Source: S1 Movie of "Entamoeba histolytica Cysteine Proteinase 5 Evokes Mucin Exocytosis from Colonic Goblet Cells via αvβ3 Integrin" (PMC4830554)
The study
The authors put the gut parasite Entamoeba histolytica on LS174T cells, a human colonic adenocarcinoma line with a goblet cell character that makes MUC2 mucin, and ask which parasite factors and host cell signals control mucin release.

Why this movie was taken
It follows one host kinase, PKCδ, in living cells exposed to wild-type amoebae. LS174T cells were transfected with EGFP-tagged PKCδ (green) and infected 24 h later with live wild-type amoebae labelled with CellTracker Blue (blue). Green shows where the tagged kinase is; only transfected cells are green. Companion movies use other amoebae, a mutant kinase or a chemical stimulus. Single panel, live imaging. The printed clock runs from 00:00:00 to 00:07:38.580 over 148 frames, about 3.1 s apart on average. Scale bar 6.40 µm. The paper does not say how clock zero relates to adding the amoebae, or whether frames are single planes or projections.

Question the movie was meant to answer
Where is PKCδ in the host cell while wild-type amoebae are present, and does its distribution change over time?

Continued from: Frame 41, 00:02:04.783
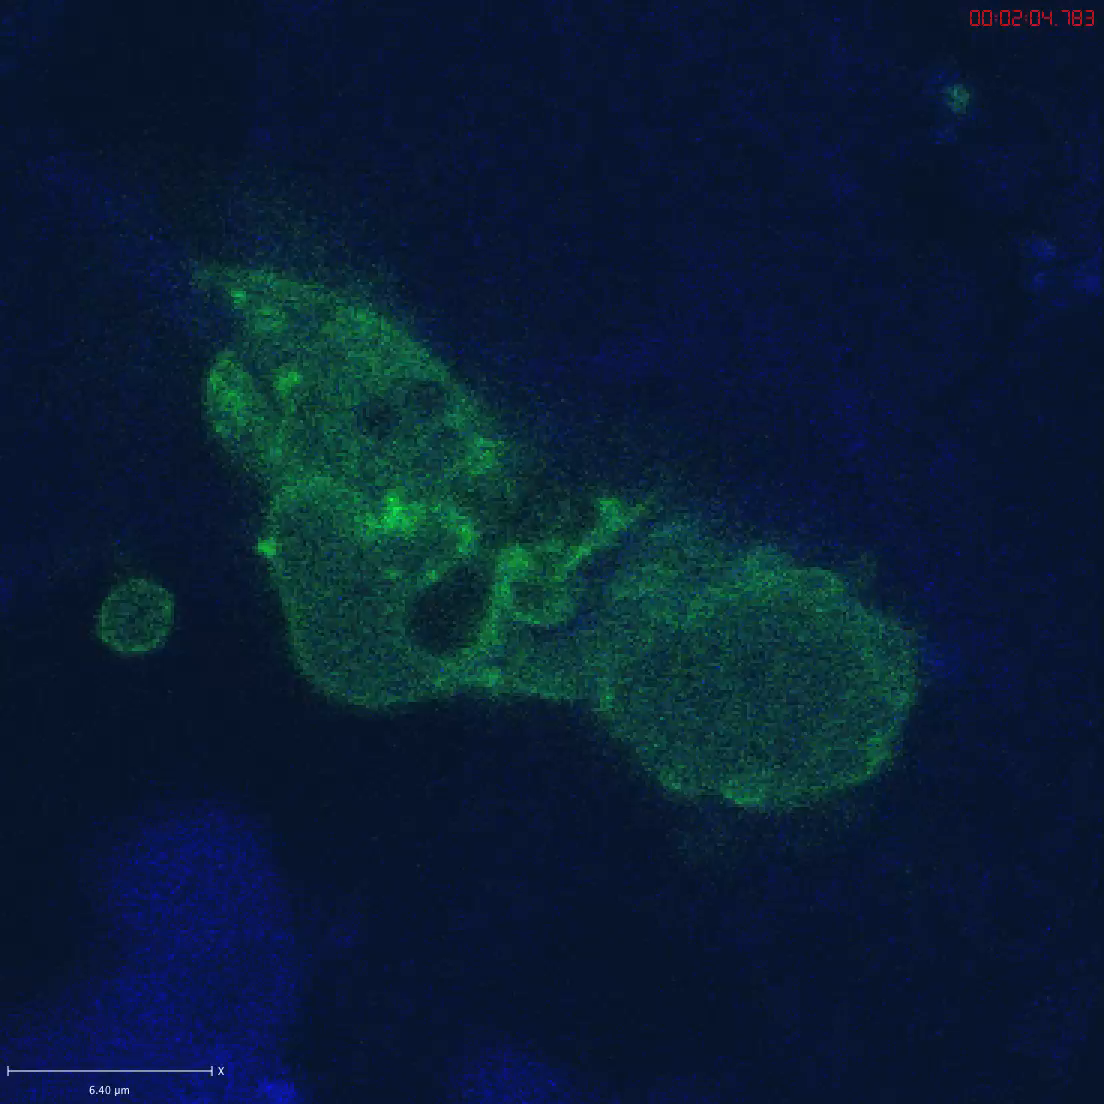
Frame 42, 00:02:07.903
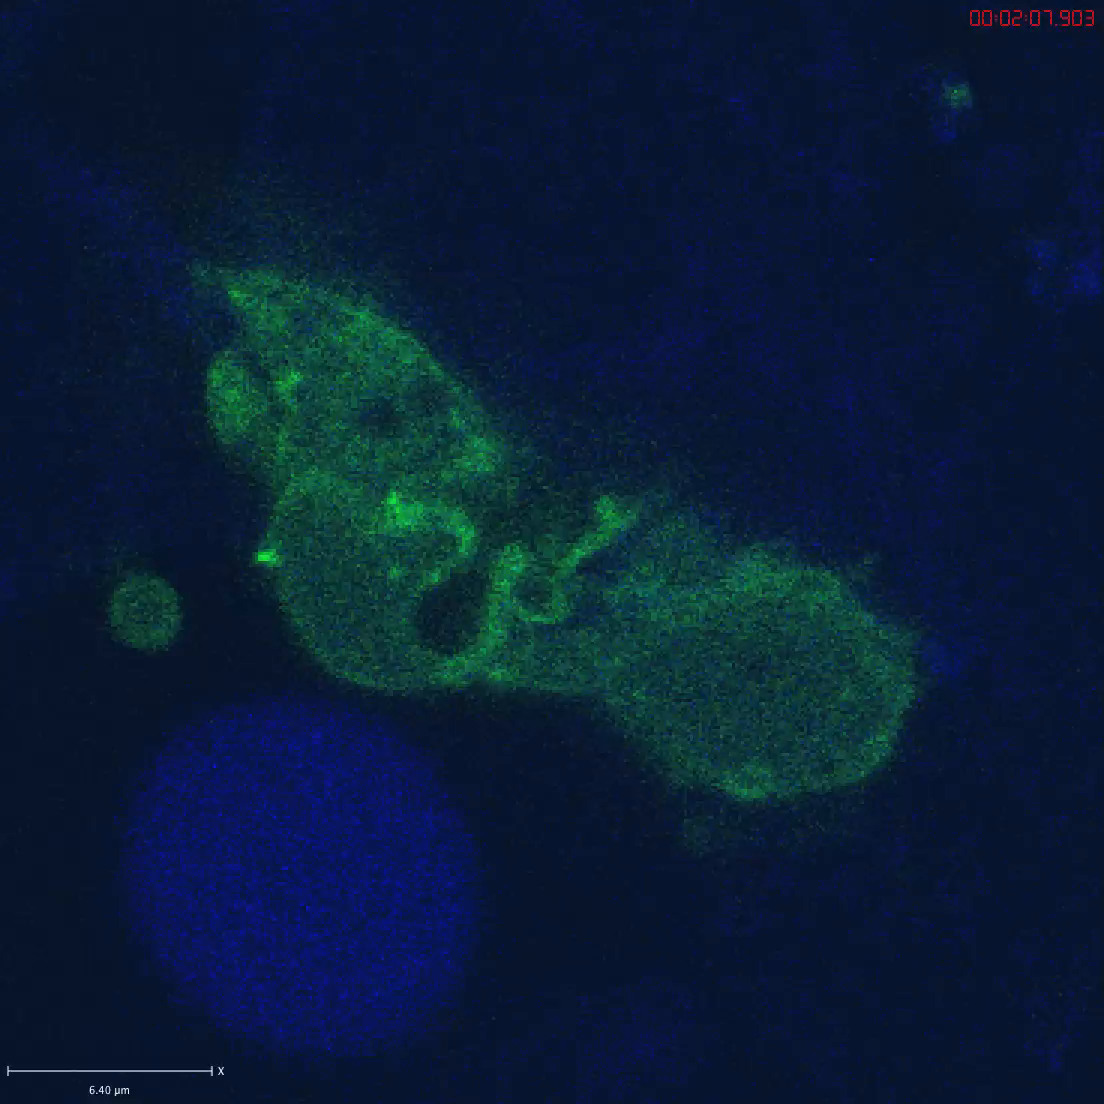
The amoeba strikes a third time, so the withdrawal I described as the end of its attack was only a pause. In three seconds it fills a smooth, nearly circular lobe about 11 µm wide, whose front reaches roughly 3.5 µm further, to within about 1 µm of the host's middle lobe. Even CellTracker label without vacuoles fits cytosol forced into a bleb. No connection to the body shows, so the neck probably lies out of plane, and part of the lobe may have come in from there.

The host's facing edge draws back by 0.5 to 0.9 µm and its nearest corner flattens. Pushing out of plane could explain this, but with an open gap here, a focal change is at least as likely.

PKCδ keeps the same weak edge opposite the amoeba, about 20% brighter than the cytoplasm inside, and does not respond to this approach within one interval. The sphere's ring and the lower lobe's brighter edges fade together, favouring a focal change over loss of kinase from membranes. Sharper curved strands around the slightly narrower dark compartment support a folded surface pocket.

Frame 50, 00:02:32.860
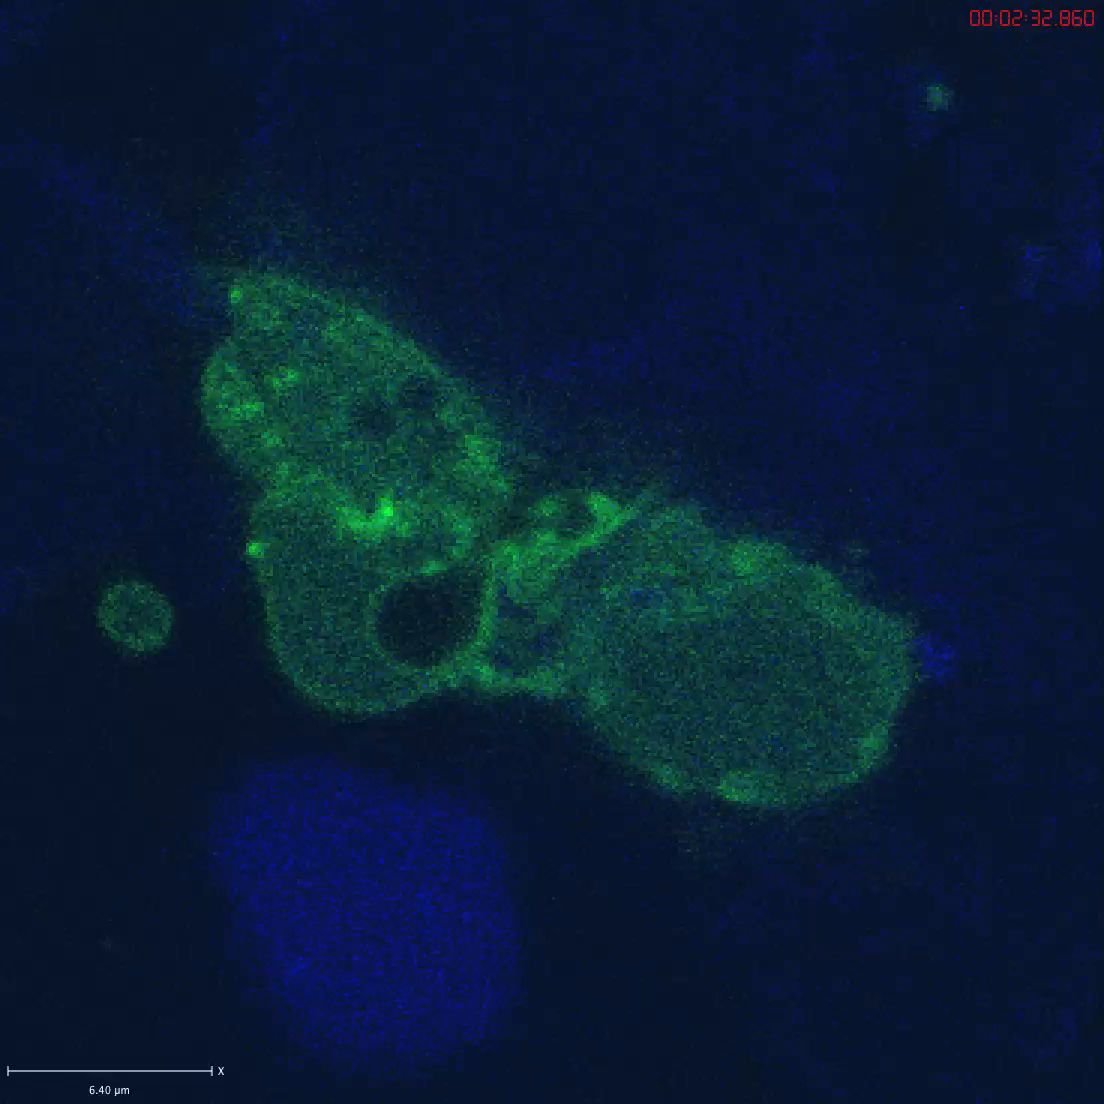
The amoeba's third strike fails to produce visible contact, and its lobe withdraws. It retreats slowly until about 2:23; by 2:29 its front flattens and notches, and its width falls from about 11 to 9 µm, leaving a gap of 1.5 to 2 µm. Cortical contraction draining cytosol elsewhere probably explains this, though part of the lobe may have left focus.

The host expands into the space, its middle lobe gaining about 0.7 µm. Its dark compartment grows steadily to about 3 µm across and becomes round, with a smooth wall. That favours a swelling vacuole or fluid-filled pocket under pressure, and weakens my folded-pocket reading; a mucin granule cannot be identified without MUC2. Beside it, the cup abruptly gives way to a bright meshwork around a second dark space, probably folds rearranging or shifting through focus.

PKCδ now draws a thin rim along the middle lobe's amoeba-facing edge, about 25% brighter than the cytoplasm inside. The edge holds its brightness while that cytoplasm dims, so kinase may be shifting to the membrane, although a steeper membrane in this plane would also define it better. PKCδ also outlines the enlarged compartment and shows more puncta in the upper lobe, possibly on internal membranes. The sphere's ring keeps flickering.

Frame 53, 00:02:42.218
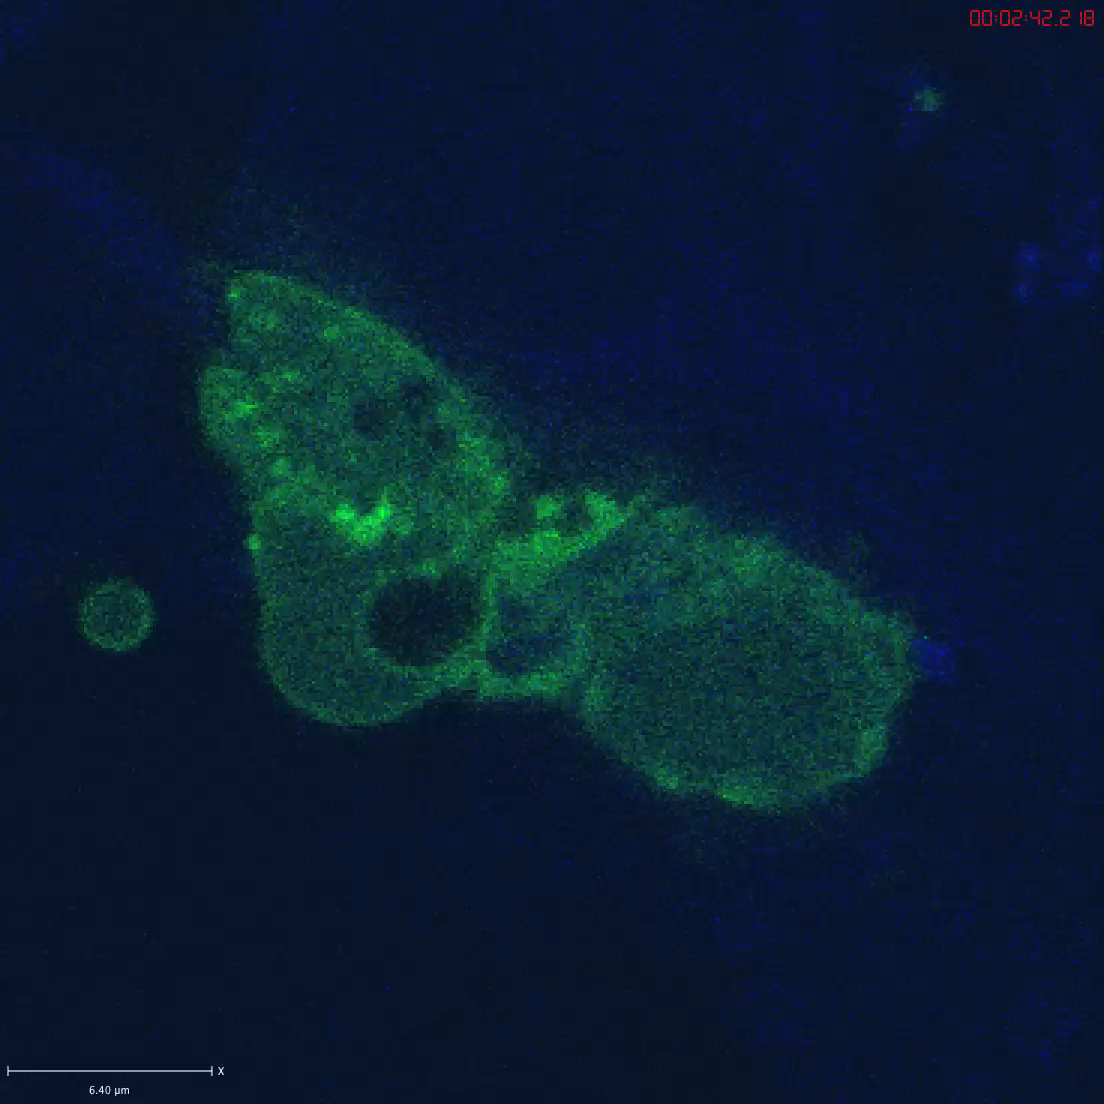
The amoeba breaks off its third strike by leaving the imaged plane. Its lobe shrinks from about 9 to 5.5 µm wide by 2:39 and is gone three seconds later. It dims and closes in from nearly all sides, including the far edge, as expected when the rounded tip of a bleb drops out of an optical section. The host stays sharp, so the amoeba itself probably withdrew above or below; cytosol draining back through the out-of-plane neck could contribute. It may still be close by.

The host keeps changing slowly: its middle lobe extends about another 0.3 µm, but its dark compartment stays near 3 µm across, so swelling there has paused. The neighbouring dark space becomes rounder and more clearly walled, perhaps a second vacuole or pocket.

PKCδ keeps its thin rim on the middle lobe, still about 25% brighter than the cytoplasm inside, so the rim persists as the amoeba leaves but does not grow over these 9 seconds. Upper-lobe edges are also slightly sharper. The sphere's ring returns as it drifts about 0.6 µm away, confirming that it is not firmly attached. Most kinase remains diffuse or in the established bright patches.

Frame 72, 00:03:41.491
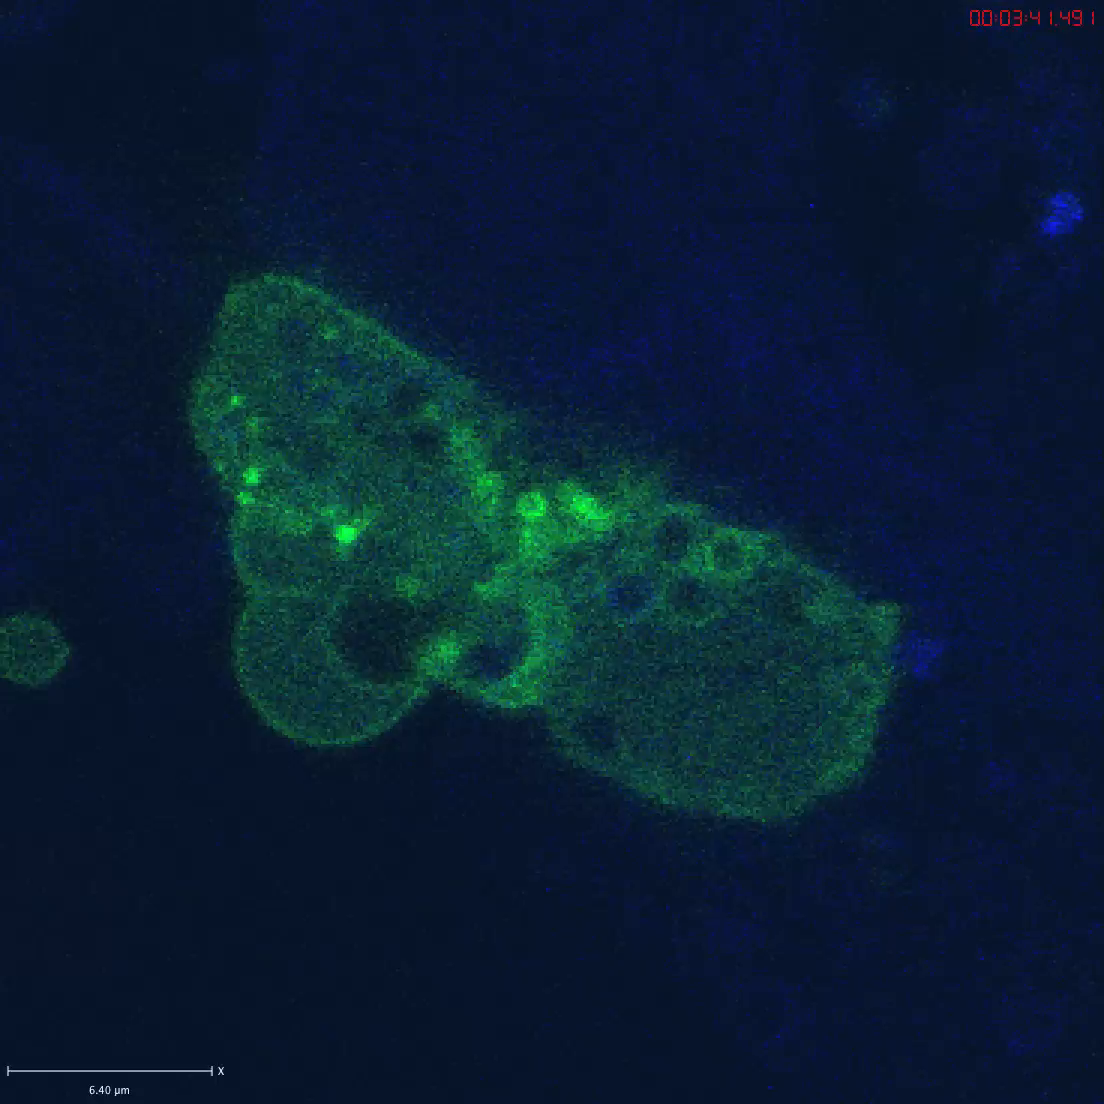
The host is rounding into blebs and opening vacuoles while no amoeba is in the imaged plane. By about 3:13 the middle lobe narrows at its base, and a thin line of PKCδ crosses part of the neck below a nearly circular outline. That line may be old cortex or membrane left as the surface bulged beyond it, or a fold; the lobe extends about 0.7 to 0.9 µm, partly through cell shift. Several spaces roughly 1 to 1.5 µm wide appear in the lower lobe, mostly after 3:13, some ringed by PKCδ. They could be swelling vacuoles, mucin granules or structures entering focus. The large compartment stops growing and its neighbour narrows.

PKCδ also changes. The middle lobe's rim rises steadily from about 25% to 65% brighter than the cytoplasm inside, because the edge brightens slightly while the interior fades, and a thinner, incomplete rim appears around much of the group. Evenly spread cytosol would not brighten at the edge, so kinase really is on or just under this membrane. How much of it arrived now is less certain, since a lobe turning more upright in the plane would reveal its rim better. The central bright patch condenses to a compact spot, and most kinase remains cytoplasmic. The sphere drifts nearly 3 µm farther away, supporting its detachment.

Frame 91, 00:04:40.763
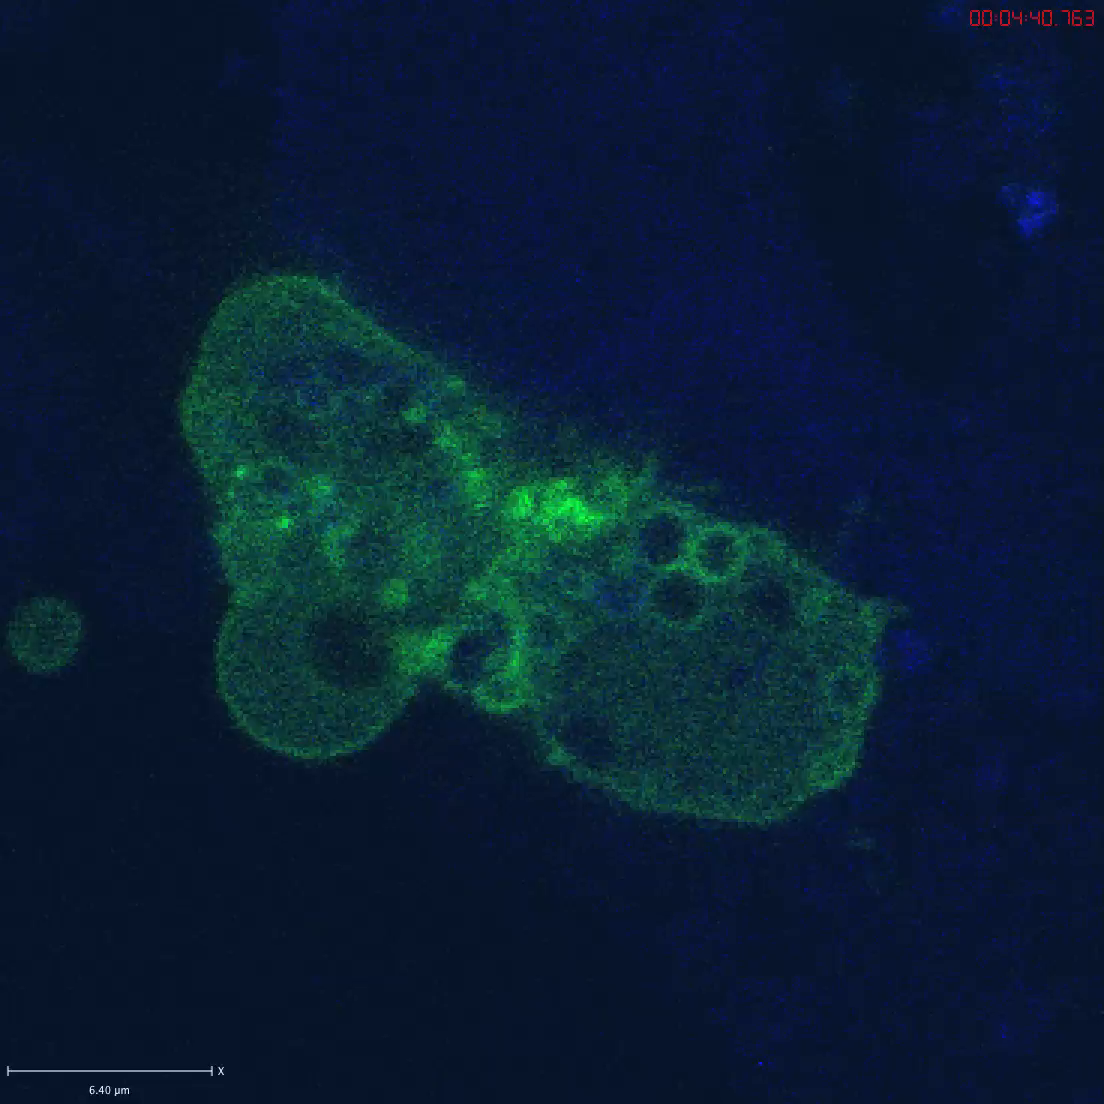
The host is now redistributing its internal compartments while the amoeba stays out of the imaged plane. In the lower lobe a cluster of spaces about 1 to 1.5 µm across becomes sharper, and PKCδ outlines two of them more brightly than the nearby cytoplasm; a small ringed one also appears near the far edge by about 4:22. The kinase may be binding their membranes, but thin cytoplasm squeezed between packed vacuoles could look similar. Without MUC2, they cannot be called mucin granules.

The middle lobe's large compartment instead blurs and narrows to about 2.5 µm, through shrinkage or focal drift. The line across its neck fades, so it was not a lasting barrier.

PKCδ keeps its thin, incomplete rim without clear strengthening. Its upper-lobe puncta dim and disperse, while the spots at the junction merge into a broader patch. That argues against progressive recruitment to the plasma membrane over this minute. The sphere drifts back toward the host, still unattached.

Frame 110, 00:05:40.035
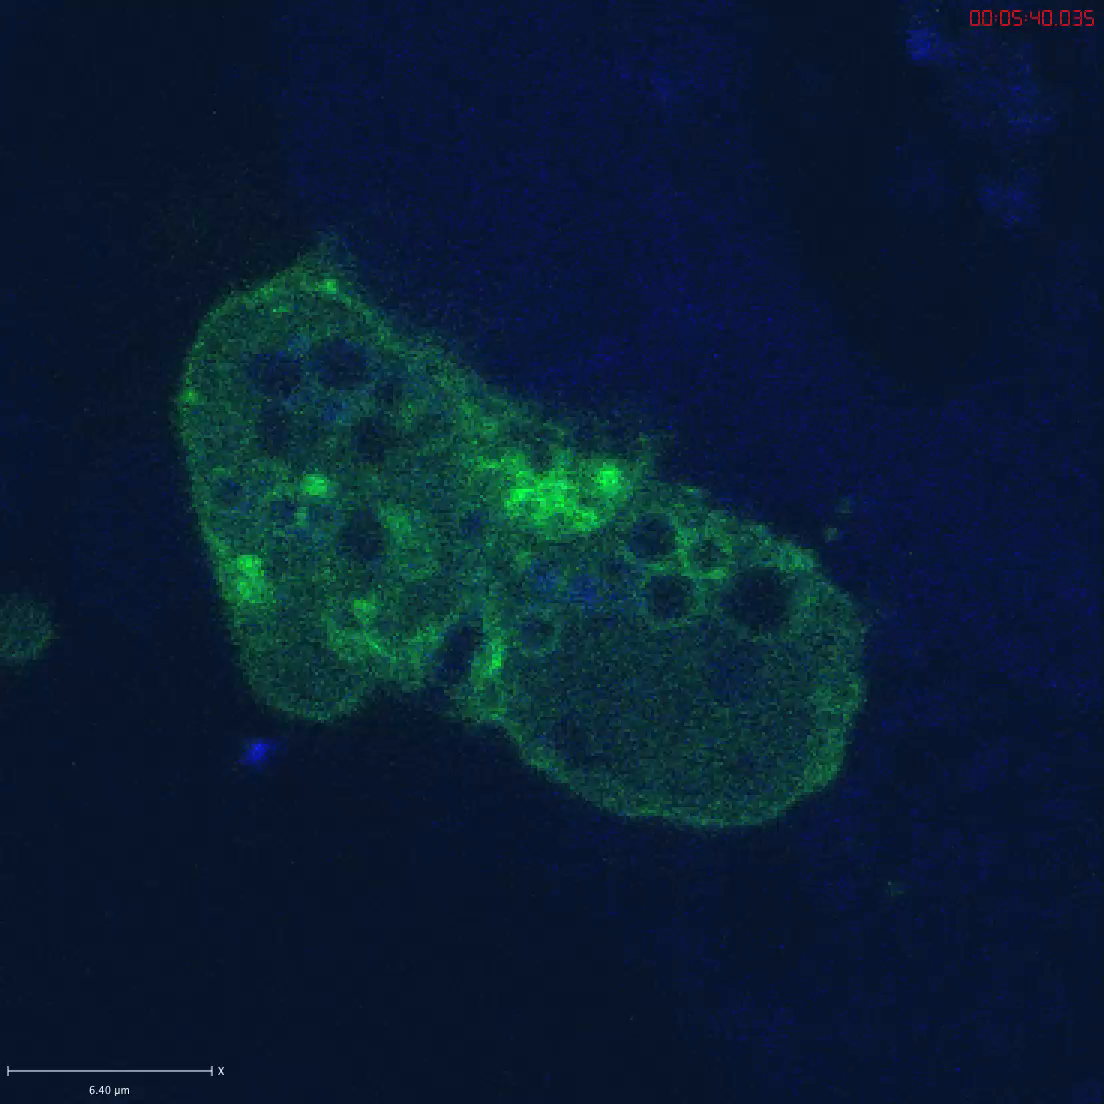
The host is drawing in its middle lobe, the reverse of its earlier expansion: between about 4:59 and 5:12 the lobe narrows from roughly 6 to 4 µm, its tip ends up just over 1 µm back, and its large compartment disappears. Cortical contraction of an old bleb could do this, but the lobe also loses its PKCδ rim in the same seconds, so a focal shift probably contributes. I therefore cannot say whether the compartment emptied, collapsed or left the plane.

Several spaces 1 to 1.5 µm wide emerge in the upper lobe, and one in the lower lobe widens to about 2 µm, consistent with vacuoles swelling or coming into view. Spots in the CellTracker channel also become clearer among the vacuoles of the upper lobe and beside the dim, nucleus-like area. They may be autofluorescent granules, stored dye or ingested amoebic material.

PKCδ gathers in a new patch at the flank where the middle lobe's neck was, and at small points on the upper lobe's edge. These may be membrane-bound kinase or folds. The lower lobe keeps its thin rim, so peripheral kinase is not lost everywhere.

A small CellTracker-labelled body appears from about 5:21, roughly 1 µm from the middle lobe, possibly the tip of a returning amoeba.

